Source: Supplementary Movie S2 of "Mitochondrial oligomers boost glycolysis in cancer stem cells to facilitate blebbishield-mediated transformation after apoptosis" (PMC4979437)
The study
The authors treat cultured human RT4v6 bladder cancer cells with drugs and death ligands and study what becomes of the cells afterwards. They are interested in apoptosis, secondary necrosis (loss of cell integrity following apoptosis), and "blebbishields", their name for cells rebuilt by fusion of apoptotic blebs.

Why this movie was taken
It compares two treatments side by side by time-lapse microscopy. Left panel: cycloheximide (CHX, blocks protein synthesis) 10 µg/ml alone. Right panel: CHX 10 µg/ml plus the death ligand TNF-α 17 ng/ml. The cells are taken to be RT4v6, the line used for these treatments in the text. Images are greyscale transmitted light, apparently phase contrast (not stated), with no fluorescent marker mentioned; the green text is only labels. Microscope: Olympus IX81, 37 °C, 5% CO2. Frame interval, total duration and scale are not given, and no clock is printed. The last frame shows labels on black with no cell image, probably an editing effect.

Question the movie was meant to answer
How do the shape and condition of the cells change over time under each treatment, and do the two treatments differ?

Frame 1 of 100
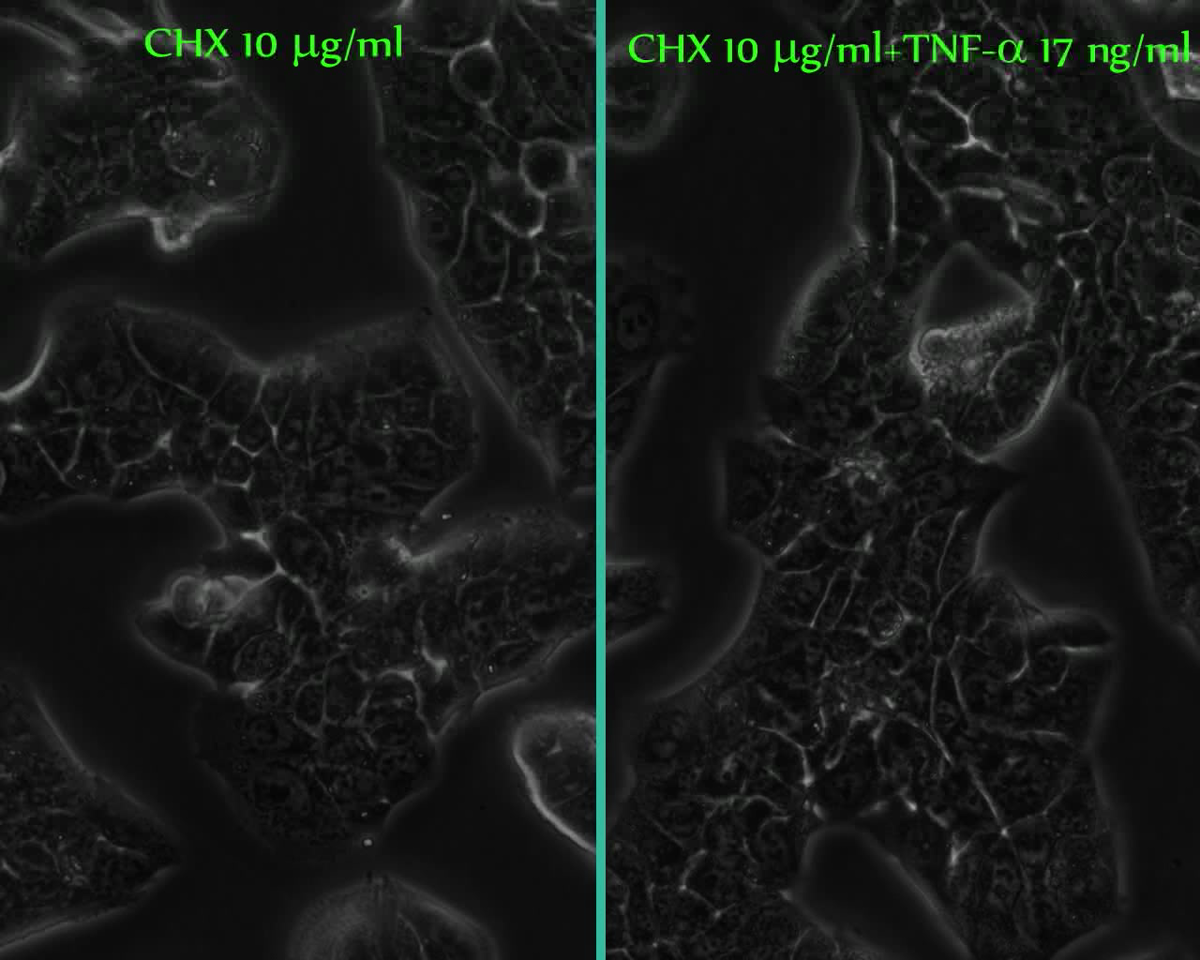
RT4v6 bladder cancer cells grow here as an epithelium, in cohesive flat islands separated by bare substrate. Neighbours are held together by cell-cell junctions and anchored below by their attachment to the dish.

In other epithelial cells, TNF-α binding to TNFR1 does two things. It activates NF-κB, which drives synthesis of short-lived protectors such as cFLIP, and it can assemble a caspase-8 complex. Cycloheximide stops the protectors from being replaced, so adding TNF-α should tip cells toward caspase-3 activation, actomyosin-driven blebbing and apoptosis. Cycloheximide alone tests what the loss of new protein does without that death signal. The later question is whether apoptotic cells stay intact, lose membrane integrity (secondary necrosis) or rebuild from blebs.

At this point both populations look largely alive and well attached. Cells are spread and tightly packed, with phase-bright borders between them, nuclei discernible in some, and smooth, continuous island margins. A few rounded, refractile cells sit at an island edge under cycloheximide alone, and one granular, brighter patch borders a small gap in the TNF-α culture. These could be dying, dividing or loosely attached cells; one frame cannot say. Neither treatment shows widespread blebbing, so this serves as the baseline, although the time since drug addition is unknown.

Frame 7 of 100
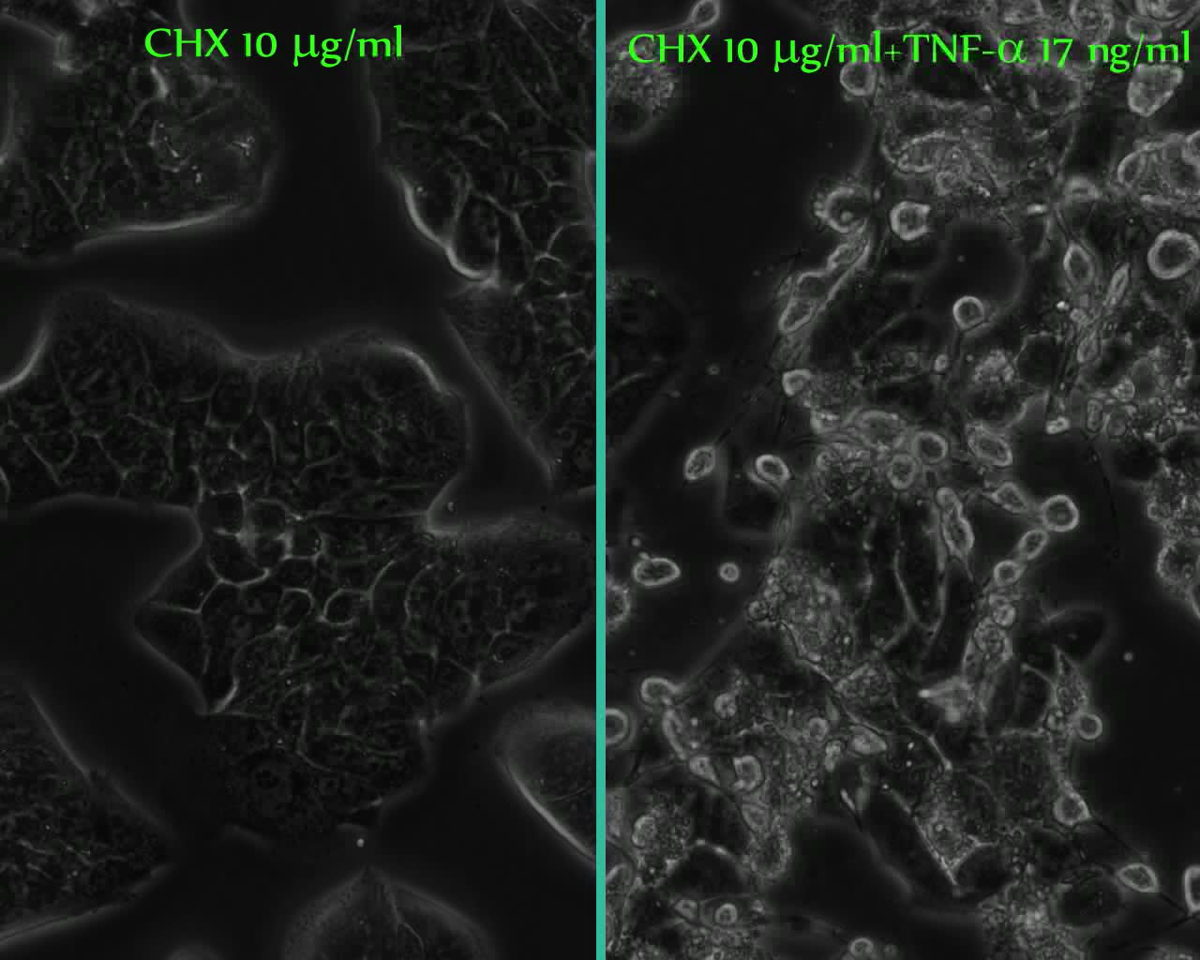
With TNF-α added, the RT4v6 cells enter apoptosis asynchronously, probably because each cell crosses its caspase threshold at its own time. Death starts in scattered patches, including the granular one by the small gap, which now looks like an early dying cell. Flat cells there break into blebs, then many condense into rounded, refractile bodies, some held by thin tethers, probably retraction fibres. Actomyosin contraction and caspase cleavage of adhesion proteins would explain this. Most of the island is now fragmenting, though some flat cells remain.

The bright rims suggest that many bodies still have intact membranes. One ballooned, clear-centred body at the island margin appears and is then lost from view, perhaps by rupture or detachment. Bleb fusion is not evident.

Under cycloheximide alone, the islands stay cohesive and the sheet is still active. The rounded cells at the island edge flatten back into the sheet as a small cleft beside them closes. Other cells round up inside the island, one becoming two-lobed, and largely flatten again within a few frames. Rounding that reverses suggests cells dividing, shifting or loosening briefly rather than dying, though I cannot tell which. Blocking protein synthesis has therefore not caused collapse by itself so far.

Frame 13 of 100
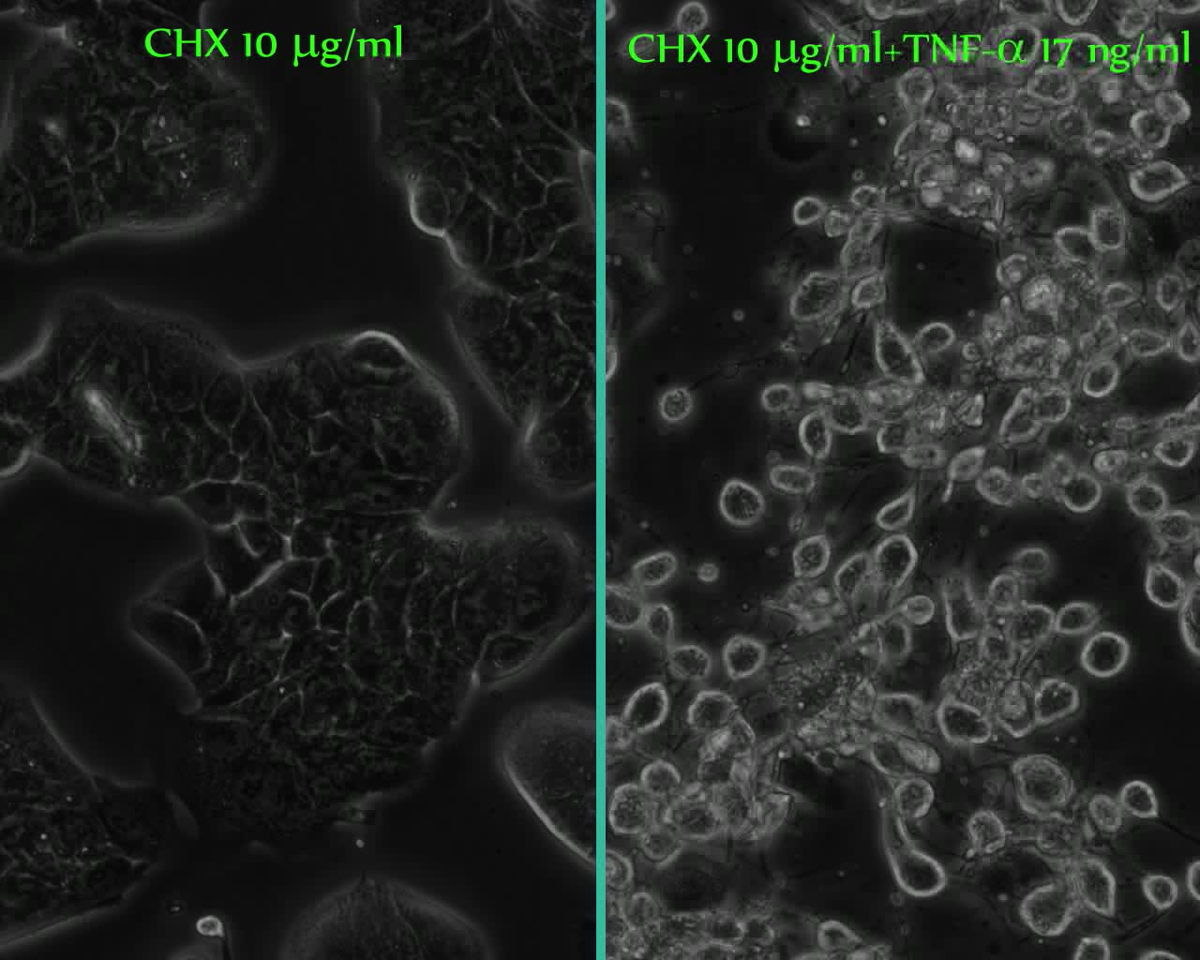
With TNF-α, almost the entire RT4v6 population has now gone through the execution phase, and the epithelium has come apart into separate rounded or teardrop-shaped cells. The last flat, elongated cells in the island centre turn granular and blebbed partway through the interval, then condense, which supports variable timing of one shared programme. Gaps widen as cells contract, while thin tethers and tapered ends show residual attachment.

Blebbing now gives way to smoother, bright-rimmed bodies with granular interiors. Contractility may be running down as ATP falls, or blebs may be drawn back in or fusing, as the blebbishield idea proposes; I cannot follow a clear fusion here. The sharp rims argue against widespread rupture yet.

Under cycloheximide alone, the islands hold together. Round swellings rise at island margins and partly subside, a bright, granular cleft-like patch forms within one island, and a lone rounded body appears. These are local disturbances, perhaps occasional deaths or sheet remodelling, without spreading.

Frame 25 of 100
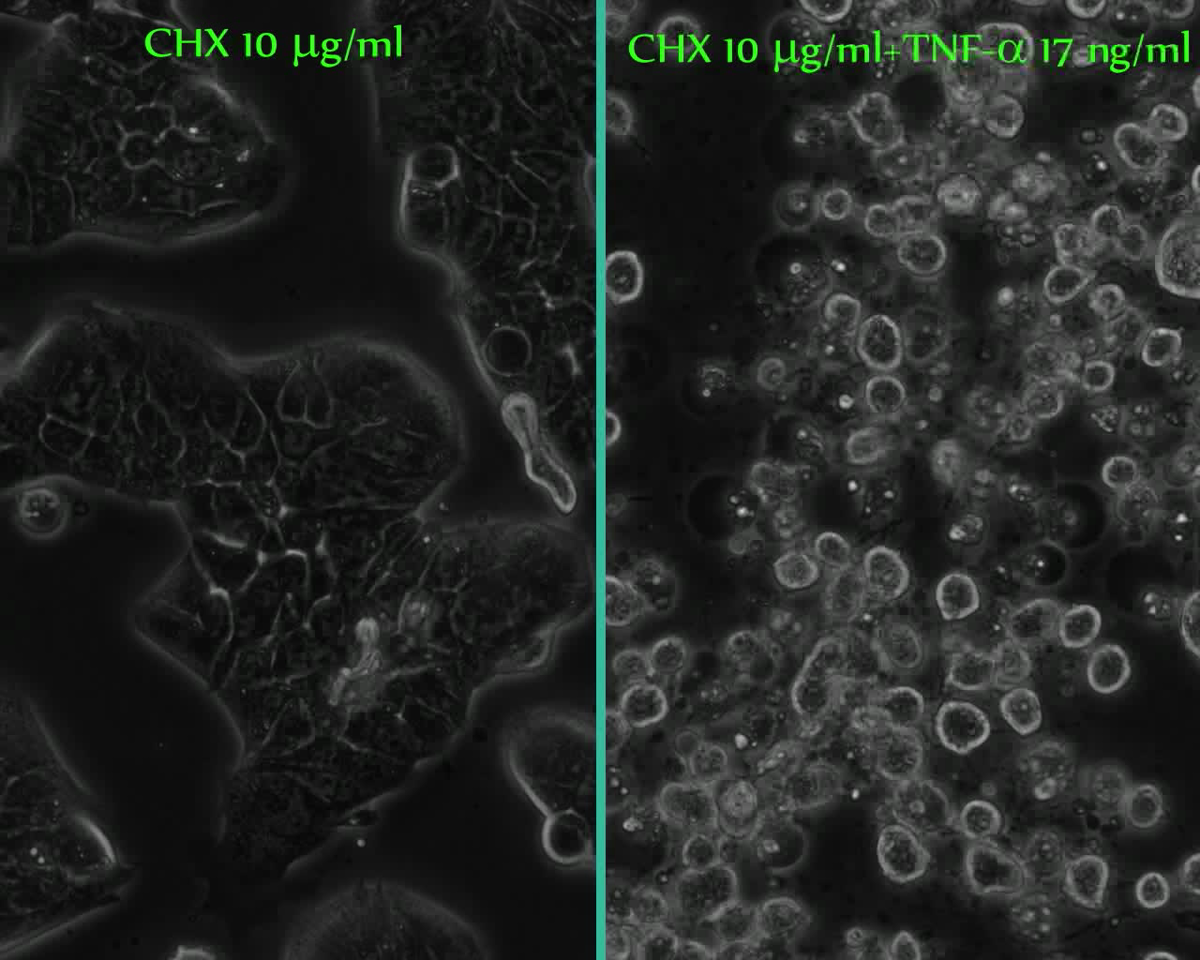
With TNF-α, the dead RT4v6 cells now begin to lose integrity one by one, which fits secondary necrosis following apoptosis. Many bright-rimmed bodies swell or fade into pale ghosts and dark, ballooned remnants, leaving small bright granules that are probably condensed chromatin or other dense debris. One oval body goes from sharp-rimmed to a ballooned sphere around a single dense granule between consecutive frames. The rim probably fades because a leaking membrane lets cytoplasm escape, reducing the phase difference; without a dye, this remains an inference. Tethers largely disappear as attachment fails, while other bodies stay sharp-rimmed, so rupture is asynchronous too. One granular clump, only partly in view, rounds into an unusually large, smooth-rimmed body that persists; fusion or swelling could explain it. Elsewhere, two bodies seem to share one outline briefly and then separate, so contact is not lasting fusion.

Under cycloheximide alone, the islands remain cohesive, but isolated cells do seem to die. The cleft-like patch rounds up inside the sheet and vanishes there as a round, granule-filled body appears at the nearby margin, suggesting extrusion. A second granular patch then breaks out in the lower part of the same island. Another cell or cluster blebs beside an island, then smooths into a dumbbell-shaped body of uncertain fate.

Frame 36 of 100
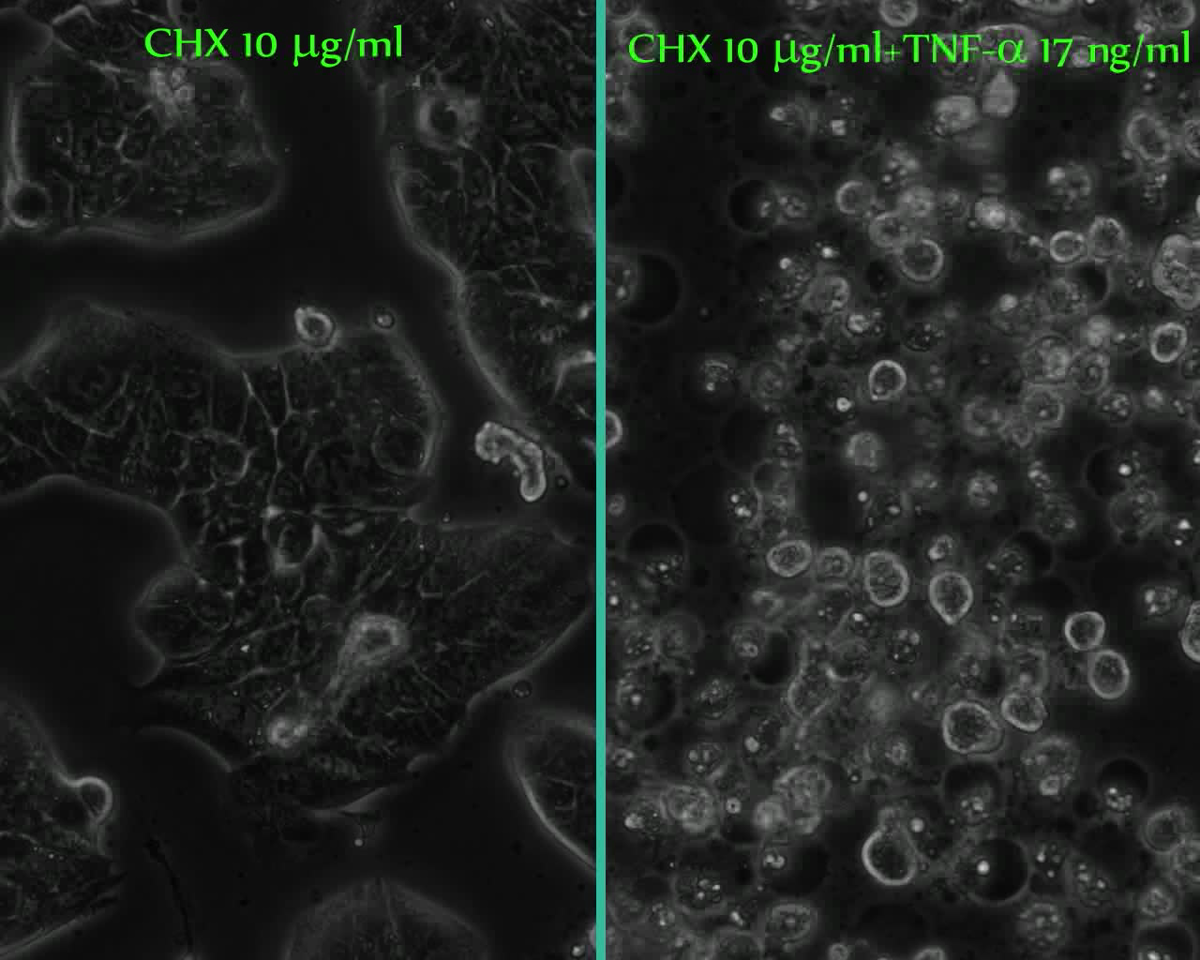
With TNF-α, secondary necrosis spreads through the dead RT4v6 population. Cell after cell loses its bright rim, leaving a pale ghost or dark balloon around a few compact granules, probably condensed chromatin. Each loss is fairly quick, but their timing is scattered, and a minority stay sharp-rimmed. With no phagocytes to clear them, apoptotic cells that run out of ATP cannot control their volume, so they probably swell and leak. The unusually large body abruptly becomes lobed while keeping its bright rim, so its smooth form was not stable; partial collapse or renewed blebbing are possible. I see no convincing recovery by bleb fusion.

Under cycloheximide alone, the islands stay cohesive while sporadic disturbances continue. The second granular patch, within the lower part of the central island, stretches into a bright band and then draws into two granular knots joined by a strand. These stay inside the sheet, so a dying cell or cells may be squeezed by neighbours without being cleared from it. Nearer the upper margin, a cell or small group turns granular and condenses, then a compact body appears at the island's edge, consistent with extrusion. The dumbbell-shaped body bends and becomes lobed without spreading.

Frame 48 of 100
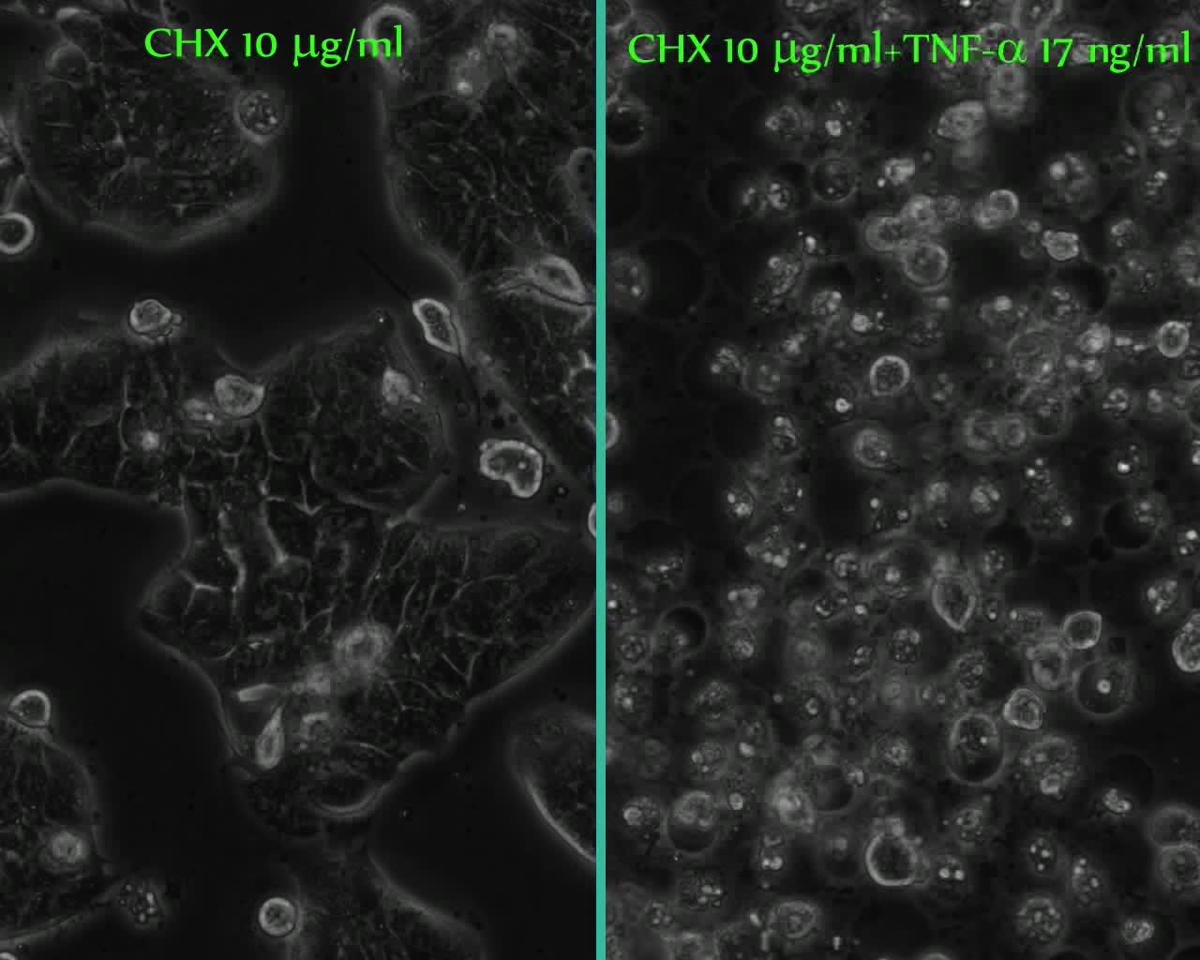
Cycloheximide alone now begins to kill RT4v6 cells more often, still one at a time within islands that hold together. New granular, rounded cells arise at several separate island margins and interiors, most of them late in the interval. Loss of short-lived survival proteins such as cFLIP or Mcl-1 probably lowers each cell's threshold slowly, without the synchronising push of TNF-α. Mitotic rounding is less likely, because cyclins need fresh synthesis and some of these cells bleb. Other cells remain active: a lower sheet advances over bare substrate and meets the central island, forming a bridge.

One cell at an island edge blebs vigorously, then within a frame becomes a smooth, angular body with thin processes and stays so. Its blebs were probably drawn back or fused, which is compatible with a blebbishield, but survival is unproven. The dumbbell-shaped body compacts into a kidney shape.

With TNF-α, secondary necrosis nears completion. The unusually large, lobed body, the most plausible fusion product so far, collapses between consecutive frames into pale granular remains, so size and a smooth rim did not protect it. More sharp-rimmed bodies fail, one turning into a pale ghost around a single dense granule, while a few rims persist. No recovery is evident.

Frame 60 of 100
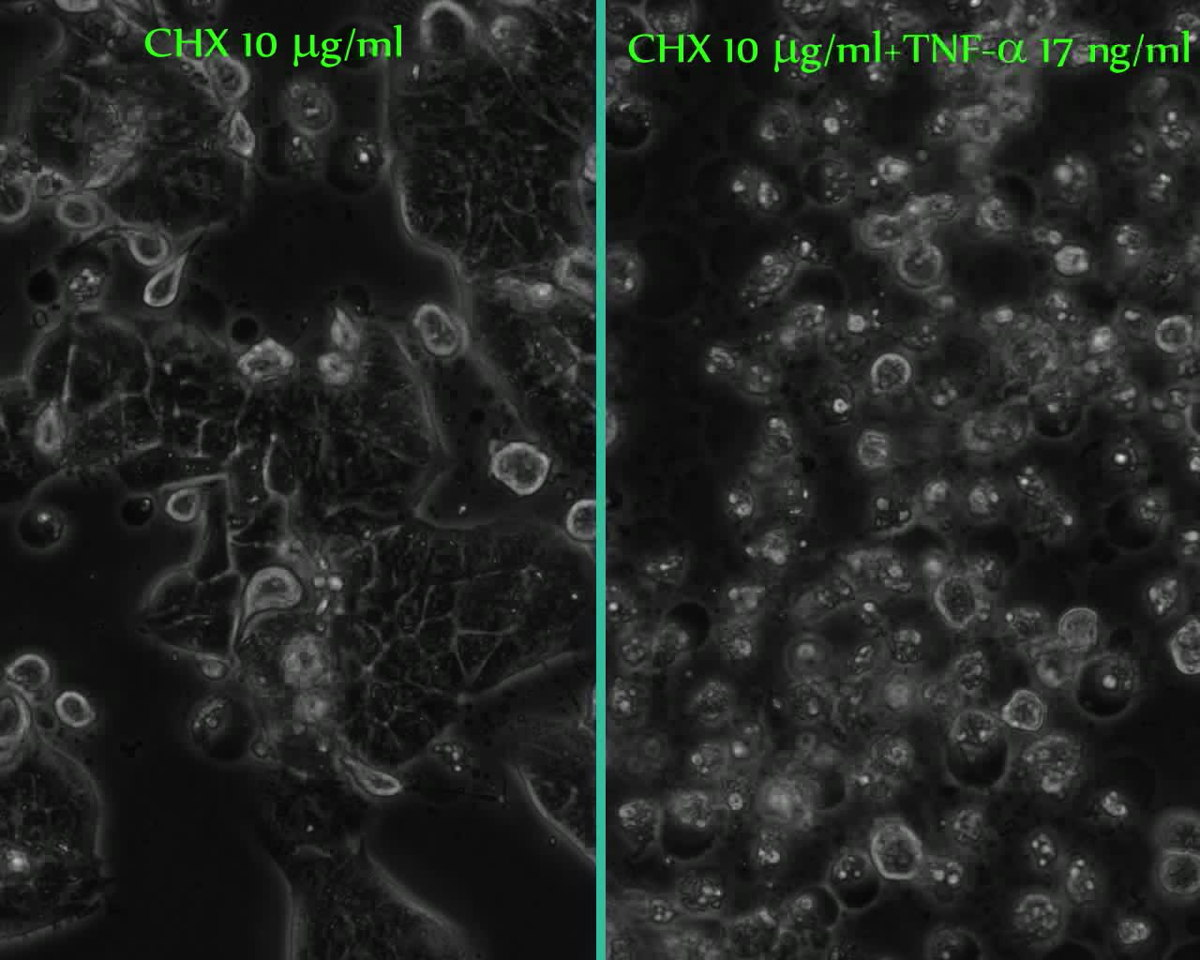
Cycloheximide alone now drives RT4v6 cells into a broader wave of death, and the islands start to come apart. Cells along several margins and the narrow waist of the central island contract into bright-rimmed teardrops held by long tails, probably retraction fibres or remaining junctions. Gaps open in the waist as its cells pull away, while parts of the sheet stay cohesive. Declining short-lived survival and adhesion proteins could explain this late, staggered onset.

Some cells here also progress to probable secondary necrosis: dark balloons and pale ghosts with a few bright granules appear beside the islands. A rounded cell that had smoothed its blebs seems to become one of these ghosts, so smoothing alone does not establish recovery. The earlier angular body loses its processes, pinches into two bright-rimmed lobes, and then the lobes merge again into a single oval that keeps its sharp rim. Lobe fusion or relaxation of a contractile constriction could both do this; neither shows survival. The kidney-shaped body fills out into a compact polygon, also sharp-rimmed.

With TNF-α, little remains to change; a few more rims fade. So far the treatments differ strongly in timing and extent, while their terminal forms look alike.

